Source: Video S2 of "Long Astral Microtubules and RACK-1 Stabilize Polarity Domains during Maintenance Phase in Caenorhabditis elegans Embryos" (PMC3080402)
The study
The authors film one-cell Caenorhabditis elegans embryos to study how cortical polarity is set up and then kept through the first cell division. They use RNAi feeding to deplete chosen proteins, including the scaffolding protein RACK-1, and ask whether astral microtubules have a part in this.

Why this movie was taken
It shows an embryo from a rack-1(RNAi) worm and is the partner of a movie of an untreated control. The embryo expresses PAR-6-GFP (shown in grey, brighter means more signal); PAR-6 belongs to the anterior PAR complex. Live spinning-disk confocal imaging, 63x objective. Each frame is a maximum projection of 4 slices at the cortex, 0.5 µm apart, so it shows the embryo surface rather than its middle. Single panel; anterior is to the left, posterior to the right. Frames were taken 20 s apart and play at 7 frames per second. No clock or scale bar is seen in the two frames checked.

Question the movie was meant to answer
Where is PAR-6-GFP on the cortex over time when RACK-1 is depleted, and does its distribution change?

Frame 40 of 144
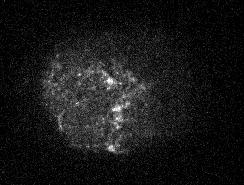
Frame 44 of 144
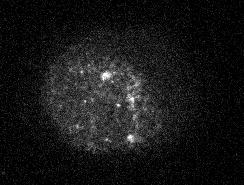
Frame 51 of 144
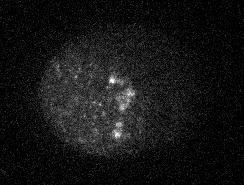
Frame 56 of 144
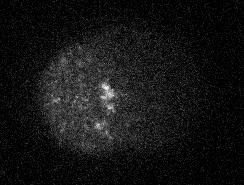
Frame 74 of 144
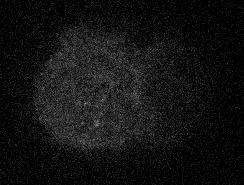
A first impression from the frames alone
Clusters converge around the girth to one focal spot, minutes before a furrow is seen. Frames: three dense groups spread across much of the visible girth at 44-45 collapse to two by 54-62 and one by 70, moving inward from opposite sides while their axial offset changes little. The spacing falls from roughly 18 µm to a couple of µm (assuming a 50 µm embryo). The embryo outline does not narrow in proportion. Inference: a local cortical sink or one-sided contraction lies on this face, or membrane-attached material is being collected. Ordinary anterior flow would not gather clusters along the girth.

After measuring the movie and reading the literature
Polarity protein clumps merge before cell division
In the one filmed embryo lacking RACK-1, three clumps of the polarity protein PAR-6 slide together into one spot by the time the first division begins and lose over half of their signal, and a fainter gathering is also measured in the one untreated embryo, so the gathering itself may be normal.

In one embryo without RACK-1, three PAR-6 clumps at the rear of an over-extended, tilted PAR-6 domain come together. They derive from a bright band near frames 33-40. Their outer distance falls from 67 px at frame 44 to 39 at 56, 25 at 64 and 19 at 68, then one patch remains at about frame 70. The cell outline does not narrow to match, and the groups approach from opposite sides, so turning of the embryo does not explain it.

What is not tested comes first: there is no myosin, actin or membrane marker, no second treated PAR-6 surface movie, and no trackable signal in the posterior. Cause is inference.

The first description needs narrowing. The motion is not only around the girth: by frame 60 the lower clump moves 37 px forward and 17 px sideways. The start distance is probably 10-15 µm, on a cap rather than the whole girth. Two groups exist about four minutes before a notch is visible, but the single spot coincides with furrow initiation. Signal is lost, not piled up: clump mass falls 61%.

A direct flow test shows convergence in the clump band at frames 50-58 (-0.05 per frame, 95% range -0.08 to -0.03) but none in clump-free anterior cortex (+0.01, -0.02 to 0.04). Injected converging spots were recovered at medium and high contrast, but not reliably at low contrast. So a broad sink is disfavoured; a narrow contraction along the rear edge stays open. I withdraw an earlier correlation column because it overlapped a clump.

The control counts against a special effect of RACK-1: its PAR-6 streak also converges at frames 33-41 (-0.06, -0.08 to -0.01) and leaves one faint spot, although another spread measure does not show this. The treated DYN-1 embryo has clumps without significant convergence. Thus gathering appears in 1 of 1 treated and, weakly, 1 of 1 control PAR-6 movies.

My reading is that leftover clumps gather as the misplaced domain retracts and straightens, while losing PAR-6. The authors report that correction, and print the clumps apart in Fig. 1F and single in Fig. 1G, suggesting failed trafficking or recycling. Figures 2-5 show no clump path. The later sideways jump in frames 71-73 resembles known pre-cytokinetic rotation, but I could not show that other cortex rotates. What remains new is modest: the path, timing and fading of an already reported clump phenotype.

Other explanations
(1) Local contractile focus or one-sided contraction confined to the rear edge: about 30%. FOR: top group +21 px and bottom group -24 px in y by f66; band b negative at f50-58; also seen in control. AGAINST: anterior strip does not converge; no myosin or actin marker, so not tested.
(2) Turning out of the imaged slab: about 3%. A turn moves all groups the same way; these approach from opposite sides near the middle of the disc.
(3) Selective fading of outlying groups: a real contributor (-61%) but tracks are continuous; about 10% as main cause. It also contributes in control S1, where thresholded mass falls steeply.
(4) Debris or polar body: about 2%; clumps arise from resolved PAR-6 structures.
(5) Drift, duplicated frames, display scaling: excluded as the cause.

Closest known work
Nearest: PMC3080402 (source, opened): same clumps, separate then single, as stills from this movie. Left as new: the path and timing of merging, the 61% signal loss, and a weaker convergence in its own control.
PMC6679585 (Hirani 2019, passages opened): anterior membrane structures, including those carrying a CDC-42-associated PAR-6 pool, are filopodia, peaking at the establishment-to-maintenance transition, then declining until cytokinesis. Same: place and decline. Different: no giant clumps or merging in the passages read.
PMC3335856 (RAB-5, passages opened): short-lived PAR-6 puncta, part overlapping endocytic markers; trafficking loss disturbs cortical PAR-6. Same: trafficking link. Different: no merging to one focus in passages read.
PMC6803361 (Singh 2019, passages opened): rotational cortical flow just before the contractile ring. Resembles the f71-73 sweep, not the merging.
PMC5117871 (Reymann 2016, abstract only): equatorward flow compresses actin into a furrow.

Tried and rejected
Windowed correlation: the x=82 column, which reached x=96, overlapped the moving bottom clump, so its one-way drift is withdrawn as evidence and replaced by the cluster-free fit; posterior windows r about 0.1, unusable. Punctum tracking: too few real tracks and 1 of 2 injected controls recovered, not counted. Whole-anterior correlation for the f71-73 rotation: r about 0.2, rotation of other cortex not shown. Fixed-fraction spread in control S1 stays 23-40 px over f22-43, which went against control convergence; the flow fit at f33-41 and thresholded spread went for it, f26-33 did not. Early interval f42-50 in the main movie is inconclusive in both band and anterior strip.

